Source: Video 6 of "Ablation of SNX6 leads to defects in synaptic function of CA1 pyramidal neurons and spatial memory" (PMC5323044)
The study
The authors study what SNX6, a sorting nexin known as a cargo adaptor for the dynein-dynactin motor, does in neurons of the mouse central nervous system. They use knockout mice, behaviour tests, electrophysiology, biochemistry and live imaging of cultured neurons.

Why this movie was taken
It belongs to a set of live recordings of tagged proteins in dendrites, made to examine the identity of SNX6-associated structures. A mouse hippocampal neuron in culture expresses EEA1-YFP (green; EEA1 is an early endosome marker) and mCherry-SNX6 (red). The genotype is not given for this movie. The field shows part of a dendrite, by TIRF microscopy at 37°C. Three stacked panels show the same field: merge (top), EEA1-YFP (middle), mCherry-SNX6 (bottom). The authors added the white arrowheads. Images were acquired at 2 frames per second; the printed clock runs from 0 to 84 s, and frames in this file may not match acquired frames one to one. Scale bar 1 µm.

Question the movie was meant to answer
How do the EEA1 and SNX6 signals in the dendrite relate to each other in position and behaviour over time?

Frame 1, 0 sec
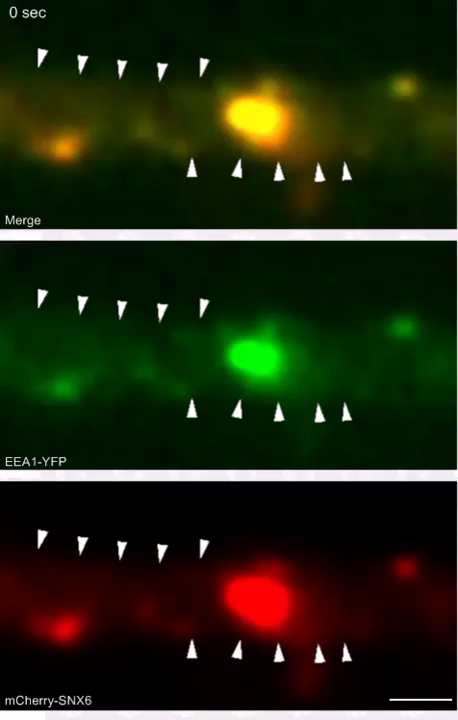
This stretch of dendrite holds a small set of early endosomes, the compartments that receive endocytosed membrane and sort receptors for recycling or degradation. EEA1 is known to bind PI3P and active Rab5 on these membranes and to tether endosomes before fusion. SNX6, a BAR-domain sorting nexin, pairs with SNX1 or SNX2 on curved endosomal membrane, where cargo leaves in tubules, and it can link that membrane to dynein-dynactin. The experiment asks whether SNX6 sits on EEA1 endosomes, and whether the two proteins stay together when those structures move or change shape.

At the start, both proteins already share the same structures. One large body, about 1 µm across, carries strong EEA1 and SNX6; it could be one enlarged endosome or a cluster too tight to resolve. Smaller puncta on either side also carry both, with proportionally more SNX6 on one of them. SNX6 reaches slightly beyond EEA1 at one edge of the large body, which might reflect an SNX6-rich subdomain, though its near-saturated signal could also cause this. Faint SNX6 with little EEA1 enters a small projection from the shaft, possibly a spine. The arrowheads presumably mark a path along the dendrite, but one frame cannot show transport.

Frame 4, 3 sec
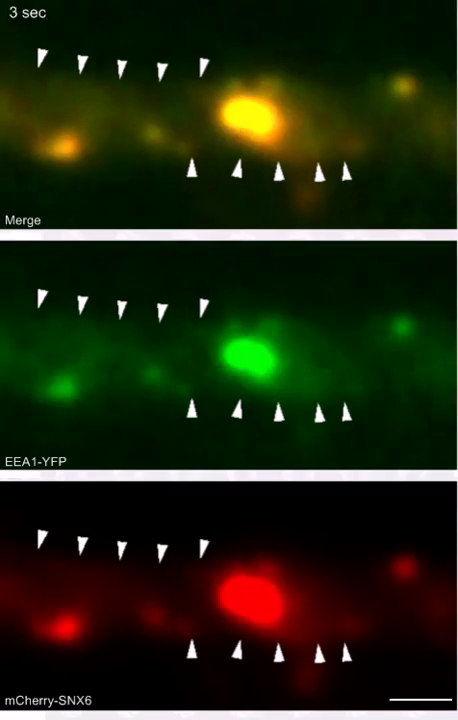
The large endosome has begun to creep along the shaft, and EEA1 and SNX6 travel with it together. Over 3 s it shifts steadily by roughly 0.1 µm toward the brighter of the two flanking puncta, while both flanking puncta stay nearly in place, so this is organelle movement and not drift of the field. At about 0.03-0.04 µm/s, it moves far slower than freely running dynein or kinesin cargo in other neurons, which typically covers 0.5 µm or more per second. Probably the endosome is tethered, or opposing motors are pulling on it; movement of the surrounding cytoskeleton is another possibility.

A faint small endosome in the gap, carrying both proteins, edges a similar distance the opposite way, toward the large body, and becomes more distinct. It could be gaining protein or settling closer to the coverslip, where TIRF excites it more. The two have not met, so nothing yet shows fusion.

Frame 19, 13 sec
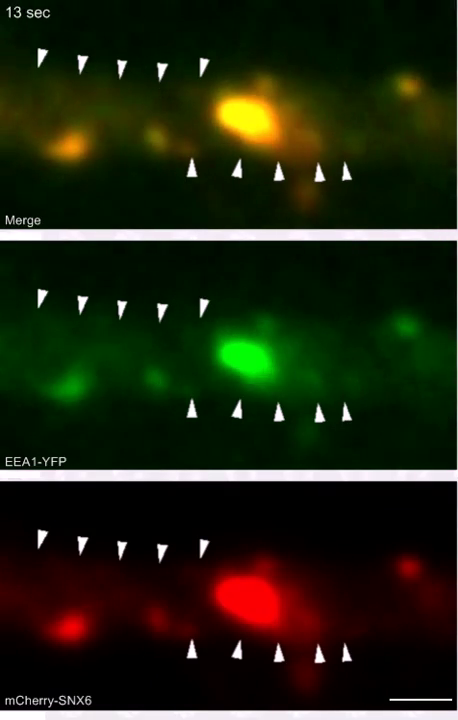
The large early endosome is not being carried anywhere: over 10 s it rocks back and forth by less than 0.1 µm with no sustained direction. The creep I described at 3 s did not continue, so it may have been part of this confined wobble. Tethering or balanced motor pull would both explain it. EEA1 and SNX6 rock together, and the flanking endosomes drift by only about 0.1 µm.

The small endosome in the gap makes the largest move. At 8-9 s its EEA1 and SNX6 signals jump 0.3-0.4 µm toward the large endosome, leaving its usual site empty, and by 10 s they are most of the way back. The two signals are briefly offset during the jump, SNX6 leading on the way out and EEA1 on the way back, as successive exposures of one moving organelle would produce. So fast a reversal suggests a tethered endosome swinging on its anchor rather than a steady approach.

By 13 s, a diffuse SNX6 patch with little EEA1 has strengthened beside the large endosome, toward the projection. It could be an SNX6-coated tubule leaving the EEA1 domain, as sorting nexins do elsewhere, or a carrier arriving or rising into focus. No connection or scission is resolved.

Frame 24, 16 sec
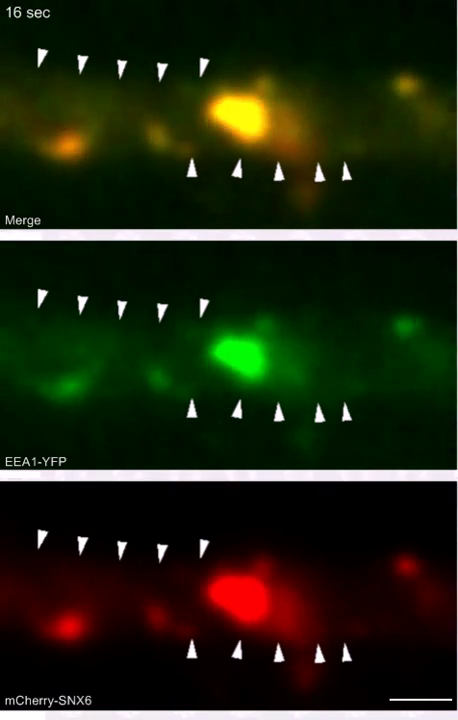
The large early endosome is creeping again toward the brighter flanking endosome, and EEA1 and SNX6 still move with it as one unit. It shifts by about 0.1 µm in 3 s, while the flanking endosomes barely move. Its trailing side draws in more than its front advances, so the body looks more compact and tapers toward the direction of travel. That shape suggests a pull on the front, perhaps from a motor, but rotation or tilting could produce it too. The shift slightly exceeds the earlier wobble but is not yet sustained transport.

The SNX6-rich patch follows and gains on it. Between 14 and 16 s its centre moves steadily toward the large endosome by nearly 0.2 µm, at about 0.09 µm/s, while it stays continuous with the body and contains weak EEA1. This looks like a tubule being drawn back in, or a neighbouring SNX6-rich structure arriving at the endosome; contact or fusion cannot be told apart here. The SNX6 in the projection stays where it was, so the patch is probably not anchored there. The small endosome in the gap remains separate.

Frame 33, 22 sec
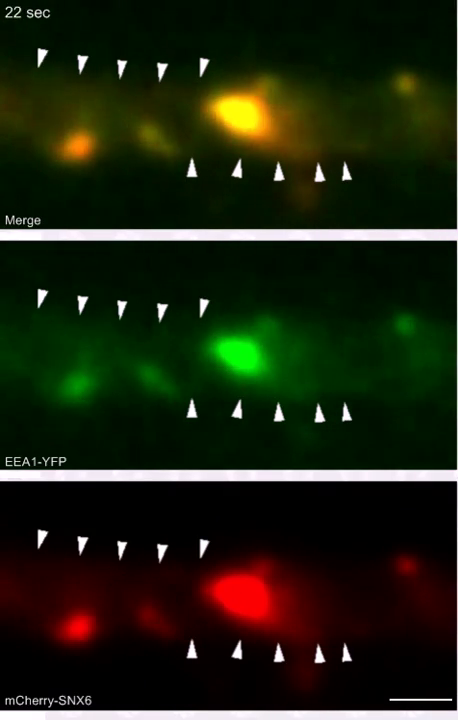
The brighter flanking endosome has now moved along the shaft, carrying EEA1 and SNX6 together. It stays near its place until about 20 s, then shifts roughly 0.15-0.2 µm toward the large endosome by 22 s, stretching along its path and then rounding up. That fits a brief motor pull or release from a tether, but one short step cannot identify the motor or rule out jiggling.

The large endosome makes no further net progress, so its creep at 16 s was again short-lived. The SNX6-rich patch behind it continues inward and by 18 s is lost in the body's edge, leaving only a weak, tapering skirt, while SNX6 in the projection persists. Because it faded at the end of an inward path, retraction into the endosome or docking with it is more likely than dispersal, though it could also have left the TIRF layer there. EEA1's bright core shrinks slightly and so does the near-saturated SNX6 core, which bleaching could explain.

The small endosome in the gap alternates between compact and elongated, carrying both proteins, so it may be a flexing tubule or two close vesicles. It remains separate from both neighbours.

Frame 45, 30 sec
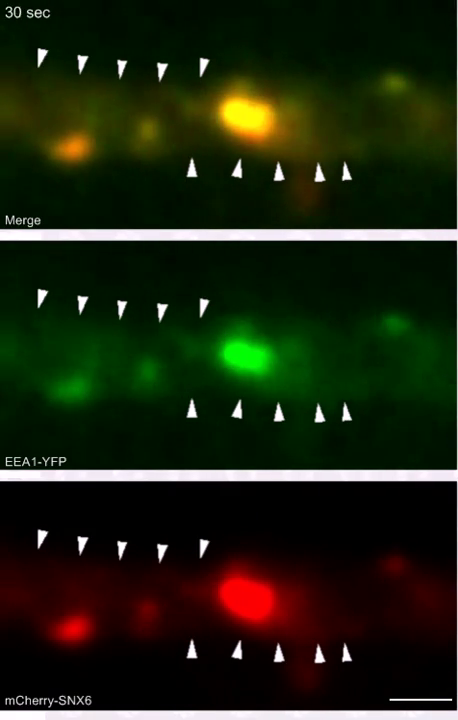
The large endosome is putting out a thin tubule from its tapered front, along the upper arrowheads. From about 26 s the front narrows into an SNX6 strand, which by 29-30 s reaches roughly 0.5 µm beyond the body and is still continuous with it; weaker EEA1 lies along the same strand. Between about 27 and 30 s the body itself shifts roughly 0.1 µm the other way, with both proteins. A motor holding the tip while the body relaxes backward would produce this, and SNX-BAR proteins are known to shape such tubules (PMC2714578). A separate small vesicle pulling away from contact could look similar.

The brighter flanking endosome gives back part of its 22 s step by about 25 s, favouring tethered jiggling over the start of a run. The dimmer endosome on the far side stays put until about 28 s, then moves nearly 0.2 µm toward the large one, with SNX6 fading more than EEA1. Since the two move in opposite directions, field drift cannot explain this.

A small shoulder with both proteins shifts from the large endosome's rear to above its middle, and the EEA1 core becomes slightly two-lobed. An attached vesicle sliding along or rotation of the whole body would explain it. The SNX6 in the projection persists.

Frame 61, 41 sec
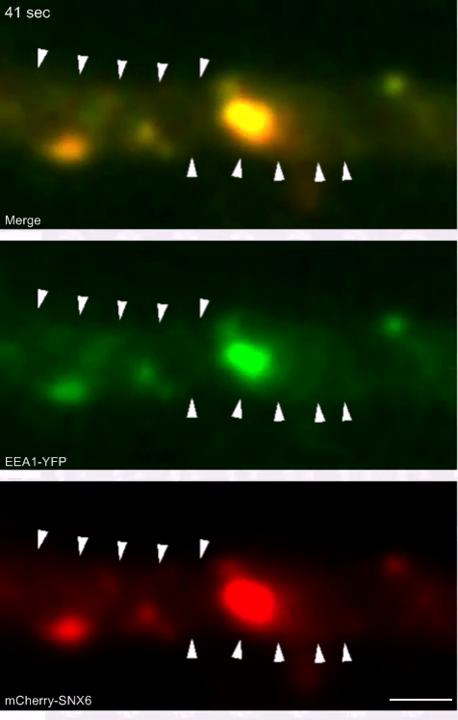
The large endosome's tubule has released a carrier, which is now travelling along the upper arrowheads toward the brighter flanking endosome. Between 31 and 32 s the SNX6 link thins away, leaving a small spot about 0.5 µm from the body. This looks like scission, although a neck too thin or too deep for TIRF could persist. The spot almost stalls until 36 s, then speeds up to about 0.2 µm/s, passes beside the gap endosome at 38-39 s without stopping, and by 41 s is about 1.2 µm from where it came free. SNX6 is clear throughout; EEA1 is faint at first but moves with it from about 39 s. The directed run after a pause fits motor transport; it is slower than typical free motor runs.

The large endosome recoils a little further until 33-34 s, then drifts back. Its shoulder moves to the corner facing the departed carrier and persists there as a bud by 41 s, reaching 0.2-0.3 µm beyond the main body and containing both proteins. It could be a short tubule or a docked endosome.

The gap endosome extends a tail toward the large one from about 35 s, with both proteins along it. The dimmer far-side endosome becomes compact and brighter again after fading at 32-33 s, which favours movement through the TIRF layer over protein loss.

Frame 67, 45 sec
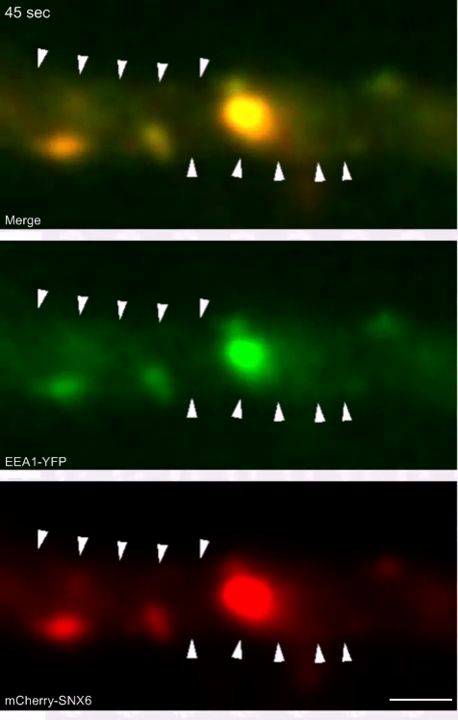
The carrier released from the large endosome keeps moving steadily away from it, with EEA1 and SNX6 together. It covers about 0.5 µm in these 4 s, slowing to roughly 0.13 µm/s, and runs along the side of the dendrite opposite the brighter flanking endosome, now nearly level with it. One-way movement over many times the size of the other endosomes' jiggles fits motor transport, but the motor and the direction of the cell body are unknown.

The small endosome in the gap is pulling itself together toward the large one. Its tail, pointing that way since about 35 s, stays nearly in place while the brightest part shifts about 0.15 µm into the tail, mostly at 43-44 s. By 45 s it is a single short, slanted body carrying both proteins. A motor holding the leading tip while the rear catches up would look like this, but so would two adjacent vesicles drawing together or a tubule tilting in the TIRF layer.

The large endosome hardly travels, but it becomes rounder and its bud sits closer to its upper middle, so the bud is not heading for visible release. The brighter flanking endosome slips just under 0.1 µm away from the large one, while the far-side endosome again fades and spreads in both channels as it shifts slightly toward it, as it did around 30 s.

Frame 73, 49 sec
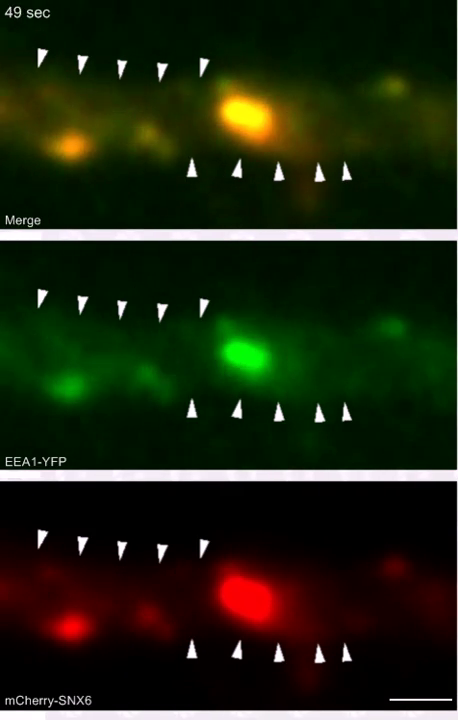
The SNX6- and EEA1-containing carrier passes the brighter flanking endosome without stopping or visibly joining it. It has moved another 0.4 µm or so since 45 s, at about 0.1 µm/s, and at 49 s lies beyond that endosome near the end of the upper arrowheads. EEA1 is clear on it up to 47 s and faint by 49 s. Passing two EEA1-positive endosomes without visibly fusing suggests its track simply runs beside them.

The small endosome in the gap has undone its contraction: it pulls out again from about 47 s, and by 48 s it shows two faint lobes, a brighter one displaced about 0.15 µm away from the large endosome and a dimmer one on the near side. Both carry EEA1 and SNX6. This reversal weakens my 45 s idea of a motor-led tip with membrane catching up; two loosely associated vesicles, or a tubule flexing through the TIRF layer, now fit better.

The large endosome stays in place, but its EEA1 core lengthens along the shaft and looks two-lobed again by 48-49 s, while the bud remains as a weak corner. The brighter flanking endosome steps back toward the large one by about 0.1 µm, and the far-side endosome returns to a compact spot. Unlike the carrier, these endosomes keep reversing, so confined and directed motion coexist here.

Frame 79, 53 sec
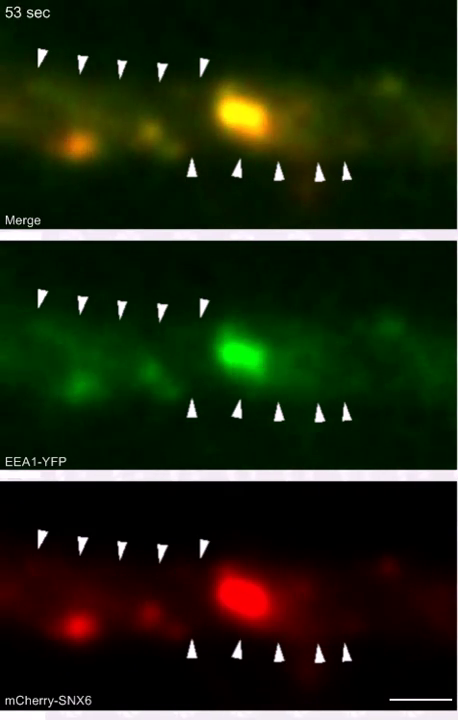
The carrier reaches the end of the upper arrowheads and is fading from view, while the established endosomes keep making short, confined moves. It advances about 0.3 µm more by 52-53 s, its SNX6 dimming and EEA1 barely above the background. From release at 32 s it has covered about 2.4 µm in one direction in 20 s, an average of 0.12 µm/s. Slow motor transport with a pause fits this; microtubules in dendrites have mixed polarity (PMC10035078), so dynein or kinesin could drive it.

The brighter flanking endosome edges about 0.15 µm further toward the large one, continuing its step at 49 s, while the large endosome slips less than 0.1 µm toward it. They still lie well over 2 µm apart, and earlier steps of this size reversed, so this is not evidence of an approach to fuse. On the brighter flanking endosome, EEA1 becomes fainter and more diffuse while SNX6 stays compact and bright. EEA1 could be leaving the membrane as the endosome matures, but a few seconds of weak signal fits a tilt that brings an SNX6-rich side nearer the coverslip at least as well.

The large endosome's bud, containing both proteins, broadens into its upper corner without separating. The small endosome in the gap remains two-lobed, and the far-side endosome fades and spreads again, mostly after 51 s.

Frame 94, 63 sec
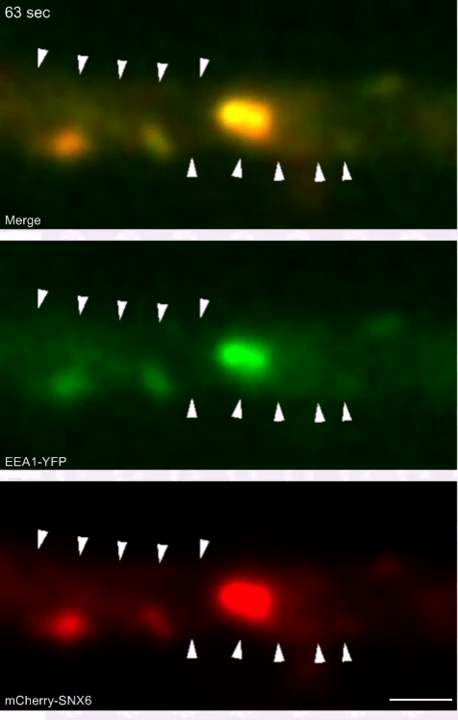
The small endosome in the gap has drawn together toward the large one again, repeating its 43-45 s contraction. It keeps a round head and faint tail until about 58 s, becomes one continuous slanted body at 59-61 s, and by 63 s its head has shifted toward the tail, with EEA1 and SNX6 along the whole body. This second cycle suggests the lobes are physically linked, so a flexing tubule or tethered vesicle pair fits better than the loosely associated vesicles I favoured at 49 s.

The large endosome's bud disappears abruptly between 55 and 56 s, losing both proteins from that corner at once. No carrier is seen leaving, so it probably retracted, rotated behind the body or left the TIRF layer, but an unseen departure is possible. The two-lobed EEA1 core then lies flatter along the shaft, consistent with rotation.

The brighter flanking endosome slips nearly 0.2 µm away from the large one, mostly after 59 s, undoing its approach. Its EEA1 recovers at 54-60 s and dims again at 62-63 s while SNX6 stays bright. Such repeated swings argue against the one-way EEA1 loss I considered at 53 s and favour tilting or depth changes. The far-side endosome condenses briefly, then stretches again.

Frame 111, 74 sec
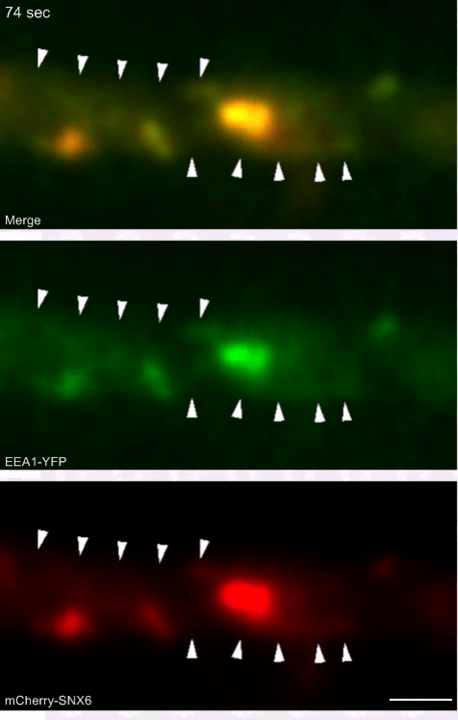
A faint structure carrying EEA1 and SNX6 arrives at the large early endosome from the gap side and appears to dock there. It is a weak spot between the last two upper arrowheads at about 67 s, shifts toward the large endosome over 68-70 s, covering roughly 0.7 µm, and by 72-74 s touches the body's upper corner as a hazy strip slanting toward the last upper arrowhead. Its faintness leaves room for one spot fading as another appears, but the stepwise approach makes an incoming carrier more likely than a tubule drawn out of the large endosome. Its direction is opposite to that of the carrier released at 32 s, so traffic runs both ways here. Contact is not proof of fusion, and the strip stays distinguishable from the body.

The established endosomes stay confined. The large one holds its place, while its EEA1 core dims slightly, which bleaching could explain. The gap endosome stays one slanted body as its head edges back slightly from the large one, so it remains linked while flexing. The brighter flanking endosome barely moves overall, and the far-side endosome condenses again with both proteins together.

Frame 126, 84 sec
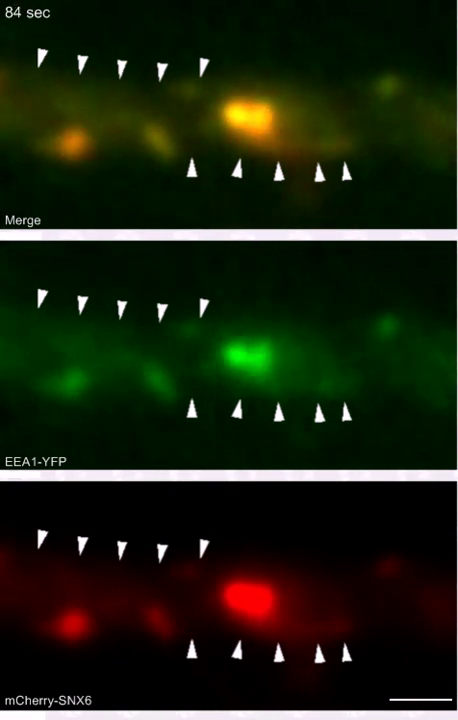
A small early-endosome carrier makes a fast run along the lower arrowheads, passing the large endosome rather than budding from it. A faint SNX6 spot is already between the gap endosome and the large one at 79-80 s, reaches the large endosome's edge by 81 s and moves along it, compact and bright with EEA1, at 82 s. At 83 s it stands clear on the far side, and by 84 s it has reached the last arrowhead, dimmer. The SNX6 spot covers about 2.5 µm in 5 s, averaging 0.5 µm/s and peaking near 0.65 µm/s, which fits motor transport; dynein or kinesin could serve, since dendrite polarity is unknown. EEA1 is too faint to follow before 81 s, then travels with SNX6 but slightly behind, as sequential exposure of a moving object would produce. The run starts beside the gap endosome, whose SNX6 brightened for one second at 78 s, so the carrier may have left it or passed over it.

The strip that docked at the large endosome by 74 s draws back slightly after 75 s and stays nearby as a faint spot with both proteins, so contact did not end in complete merging and it is not the running carrier. The established endosomes hardly move and retain both proteins.

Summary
Early endosomes receive endocytosed membrane and sort it. EEA1 marks their tethering and fusion machinery, while SNX6 is known from other work to bind curved endosomal membrane and link it to dynein-dynactin (PMC2714578). In this dendrite, one large endosome or unresolved cluster and several small endosomes carry both proteins from 0 to 84 s. They mostly make confined moves of about 0.1-0.2 µm that reverse, probably through tethering or balanced motors. Small carriers with both proteins move among them. An SNX6-rich patch draws into the large endosome at 14-18 s. A tubule grows from the large endosome at 26-31 s and apparently breaks off at 32 s; the carrier travels about 2.4 µm along the upper arrowheads by 52 s, averaging 0.12 µm/s and passing two endosomes. A faint carrier comes the other way and docks at the large endosome by 74 s, then draws back slightly. At 79-84 s a faster carrier runs about 2.5 µm along the lower arrowheads at about 0.5 µm/s, past the large endosome. Fusion is not resolved.

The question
Largely answered. EEA1 and SNX6 sit on the same endosomes and stay together as these shift, stretch or fade (0, 16, 53 and 84 s), and on carriers that move (39-47 s and 82-84 s). Spectral bleed-through alone is unlikely, because their ratio differs between structures: the brighter flanking endosome is relatively SNX6-rich, the gap endosome has proportionally more EEA1, and the projection has SNX6 with little EEA1. The overlap is therefore strong but not complete. EEA1 is faint on the first carrier before 39 s and after 48 s, so its share there is less certain. The movie cannot show that SNX6 recruits dynein, or which direction leads to the cell body; microtubules in dendrites have mixed polarity (PMC10035078). It is also one dendrite with tagged, probably overexpressed, proteins.

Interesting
1. The large endosome apparently releases a dual-labelled carrier at 31-32 s: a strand about 0.5 µm long thins, separates, pauses and then runs. Confidence is high for the movement and moderate for scission, since a neck could lie below resolution. Faster imaging with photoactivation of the large endosome would show whether its membrane enters the carrier; dynein inhibition and microtubule-polarity markers would test the motor.

2. The gap endosome repeatedly contracts and extends, with both proteins along it (43-63 s), swings 0.3-0.4 µm and back at 8-10 s, and lies where the fast carrier's run begins at 79 s. This suggests a flexing tubule or tethered vesicle pair that might also release carriers. Confidence is moderate that its parts are linked and low that it is the source. Super-resolution or correlative electron microscopy would separate these options; nocodazole would test whether microtubules drive the flexing.

3. SNX6 lies in a small projection with little EEA1 and loses over half its signal by 84 s, more than the nearby shaft, so bleaching alone may not explain it. It could be a cytosolic pool or an EEA1-poor compartment in a spine. Confidence is high for the signal, low for its identity. Test with a spine marker, a soluble fluorophore and recycling or retromer markers.

